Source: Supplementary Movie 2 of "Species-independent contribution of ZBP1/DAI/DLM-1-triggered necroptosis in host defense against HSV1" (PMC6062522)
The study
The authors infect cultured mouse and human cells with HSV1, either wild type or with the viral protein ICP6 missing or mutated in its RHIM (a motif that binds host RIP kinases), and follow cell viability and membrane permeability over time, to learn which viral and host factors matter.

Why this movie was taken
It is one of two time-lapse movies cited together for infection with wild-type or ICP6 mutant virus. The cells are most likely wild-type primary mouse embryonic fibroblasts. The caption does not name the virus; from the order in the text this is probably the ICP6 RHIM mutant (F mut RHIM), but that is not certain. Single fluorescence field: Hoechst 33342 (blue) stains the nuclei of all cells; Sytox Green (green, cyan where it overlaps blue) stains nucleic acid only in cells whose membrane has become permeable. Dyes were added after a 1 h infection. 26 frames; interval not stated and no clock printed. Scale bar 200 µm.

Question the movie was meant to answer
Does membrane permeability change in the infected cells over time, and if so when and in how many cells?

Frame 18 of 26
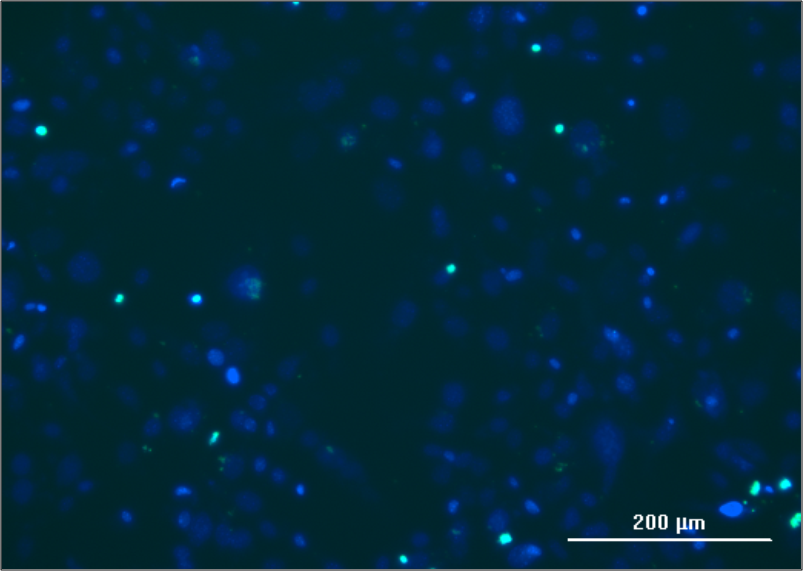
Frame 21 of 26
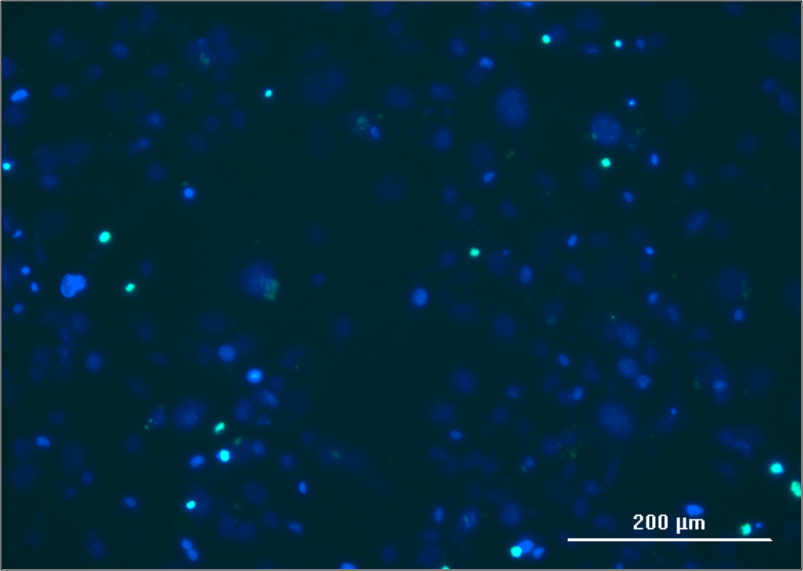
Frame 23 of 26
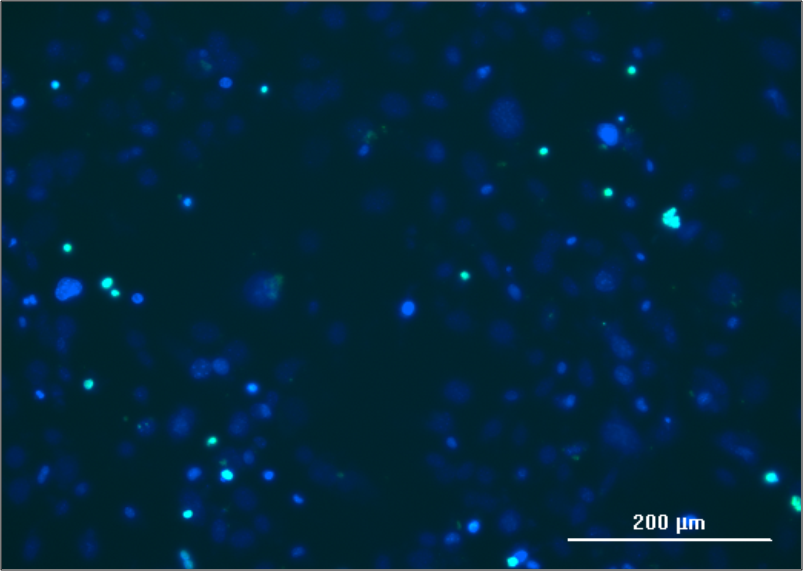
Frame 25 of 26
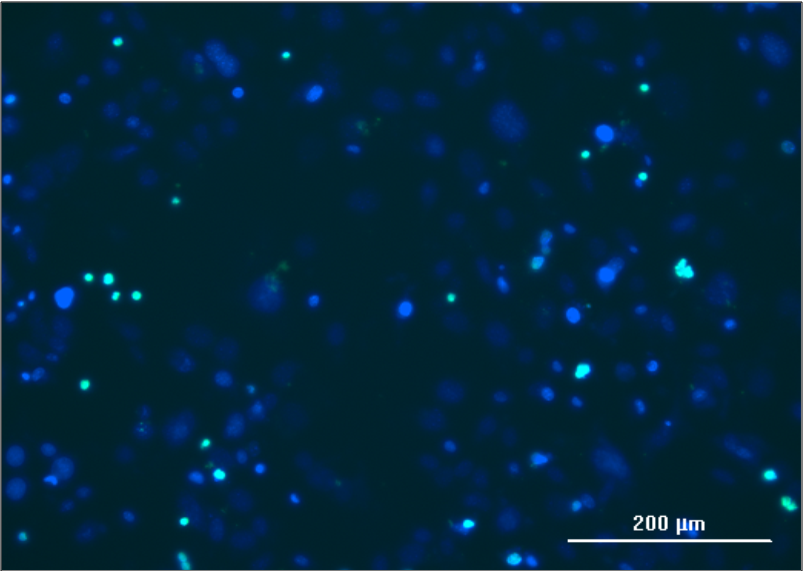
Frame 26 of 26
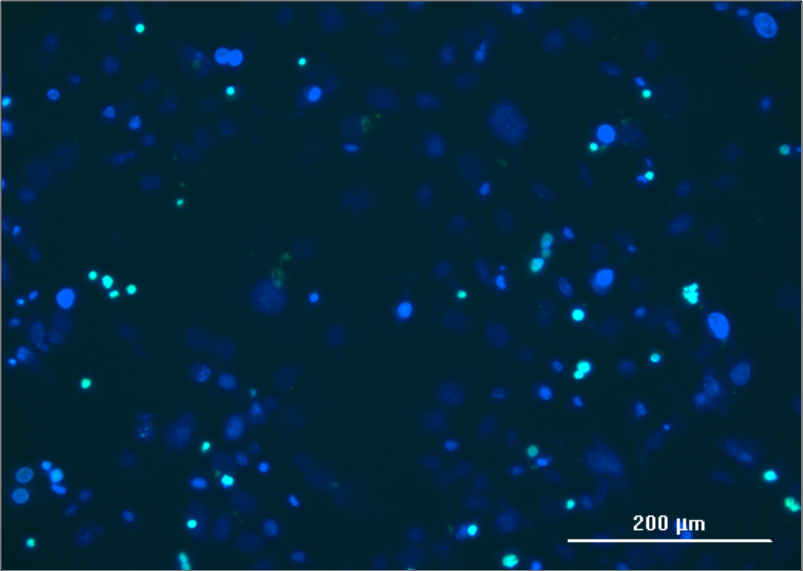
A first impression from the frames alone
Neighbouring nuclei switch to a Hoechst-bright state within one frame as a local patch. At frame 24 several nuclei within roughly 100 µm of one another become bright and smooth together, after looking pale in frame 23. Some in that patch are Sytox-positive by frames 25-26. Earlier deaths were scattered single cells. A patch that switches almost in step could reflect neighbours infected together, a multinucleate or fused cell sharing one cytoplasm, or a death signal passed between neighbours. Most pale nuclei in the same frame do not brighten, so a field-wide exposure change is unlikely. The cause is inference.

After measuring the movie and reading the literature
Late local burst of nuclear brightening before death
Late in one infection movie, seven of 22 pale nuclei in a patch about 200 micrometres wide brightened with DNA dye between two frames (3 of 120 did elsewhere), and three of those seven became leaky one by one; the sequence is known from herpes infection, and why these cells went together is untested.

The cause of this event cannot be settled here: there is no viral reporter, membrane label or blocker, and there is one field. What is seen is narrow. Between frames 23 and 24, seven nuclei right of centre became two to four times brighter in Hoechst, several shrinking, while 4 of 13 tracked nuclei inside the same outline stayed pale. The field-wide median change was 3.6%, so it is not an exposure or focus step.

Ten tracked nuclei switched at that step, against one to six at each earlier one. Seven of 22 eligible nuclei in a box round the patch switched, against 3 of 120 outside; because the box was drawn afterwards, I also drew equal numbers from eligible nuclei in every frame. Six within 100 um is then unusual (p=0.003), and 0.014 if the closest pair counts as one cell. The result is fragile: the strictest threshold loses it, since three nuclei had begun to brighten in frame 23; an 80 um radius gives p=0.07-0.09; and nearest-neighbour range is not significant. The patch is also twice as wide as first described.

The bright state is ordinary. In both movies it precedes Sytox entry, by a median of one and three frames among tracks that converted, though many were lost. In the patch, none was Sytox-positive at frame 24, two at 25 and three of seven by 26. Condensation or greater dye uptake before the membrane opens fits this. Staggered entry and pale nuclei in between argue against one fused cell.

Why these cells went together is untested. Shared infection timing, dose or cell state is the simplest idea. But a test for spread went against it: the switchers were no closer than chance to earlier dead or bright cells, and later switchers were no closer to the patch. This also counts against a signal from dying neighbours. Chance remains a serious rival. The one other movie, with more and earlier death, shows no local burst (p=0.57), though dense death could hide one.

The paper cites the movies only for increased necrosis and plots population Sytox curves. The nearest paper, PMC8310316, already shows Hoechst brightening spreading among neighbours ahead of SYTOX in HSV-1 plaques. What is left is one same-frame patch in mouse fibroblasts without visible spread: a modest new case of a known sequence.

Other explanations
1) Chance grouping in a late rise of death: about 0.35. For: 10 events, one field, strictest threshold and 80 um radius not significant, no repeat in Sup movie 1; outside the box switching also rose at frames 25-26 (5/118, 4/103 vs 3/120 at frame 24). Against: frame-corrected p=0.003, or 0.014 with the closest pair merged.
2) Death signal from a dying neighbour: about 0.07. For: known for MLKL in HT29 cells (PMC7305196). Against: no significant excess <60 um; switchers not closer to dead or bright cells; no outward spread. A signal from a cell not visibly altered is untested.
3) One fused cell: about 0.05 for the whole patch. Against: 4/13 nuclei in the hull stay pale, Sytox entry staggered, 207 um wide. Single pairs could be binucleate; no membrane label to test it.
4) Exposure, focus, drift or floating in: about 0.05. Against: 3.6% field-wide change, most bright nuclei sit where a pale one sat. Nuclei move up to about 20 px per frame, so some identities are uncertain.
The remainder (about 0.08) is a cause not listed.

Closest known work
NEAREST: PMC8310316 (opened): Vero cells, Hoechst 33342 with SYTOX Green or PI, live imaging, including HSV-1 F. First plaque cells gain Hoechst signal, this spreads to neighbours, permeability follows after a delay. Same: virus species and parent strain, dyes, order of events, local patch. Differs: Vero plaques under overlay, 3-24 h sampling, visible spread. Left as new here: only a single same-frame patch in a mouse-fibroblast field, probably with an ICP6 RHIM mutant, without the outward spread seen there.
PMC7305196 (opened): necroptotic damage passes between abutting HT29 cells, which die about 25% faster; contact range, TNF, no virus.
PMC6570482 (opened): later peaks of HSV-1 ICP4 onset at 8 and 11 h in fibroblasts, probably secondary infection; no death patch in the passages read.
PMC10374626 (opened): HSV-1 alters infected cells and their neighbours in HeLa; multiplexed staining at set time points.
PMC3599614 (opened): condensed, PI-negative Hoechst nuclei in staurosporine-treated neurons; no virus.

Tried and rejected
Exposure or focus step (3.6%). Repeated frames (none). First clustering test with edge debris: p about 0.1; replaced after coordinates showed four false events at the bottom edge. Contact-range clustering: not significant. Clustering in other frames of this movie and in Sup movie 1: not significant. Closeness of switchers to earlier dead or bright cells, and outward spread at frames 25-26: both negative, so my earlier preference for a spreading focus was lowered. Patch as the start of an outward wave: dropped. Fused cell: rejected for the whole patch, not for pairs. PMC7153753 not available.

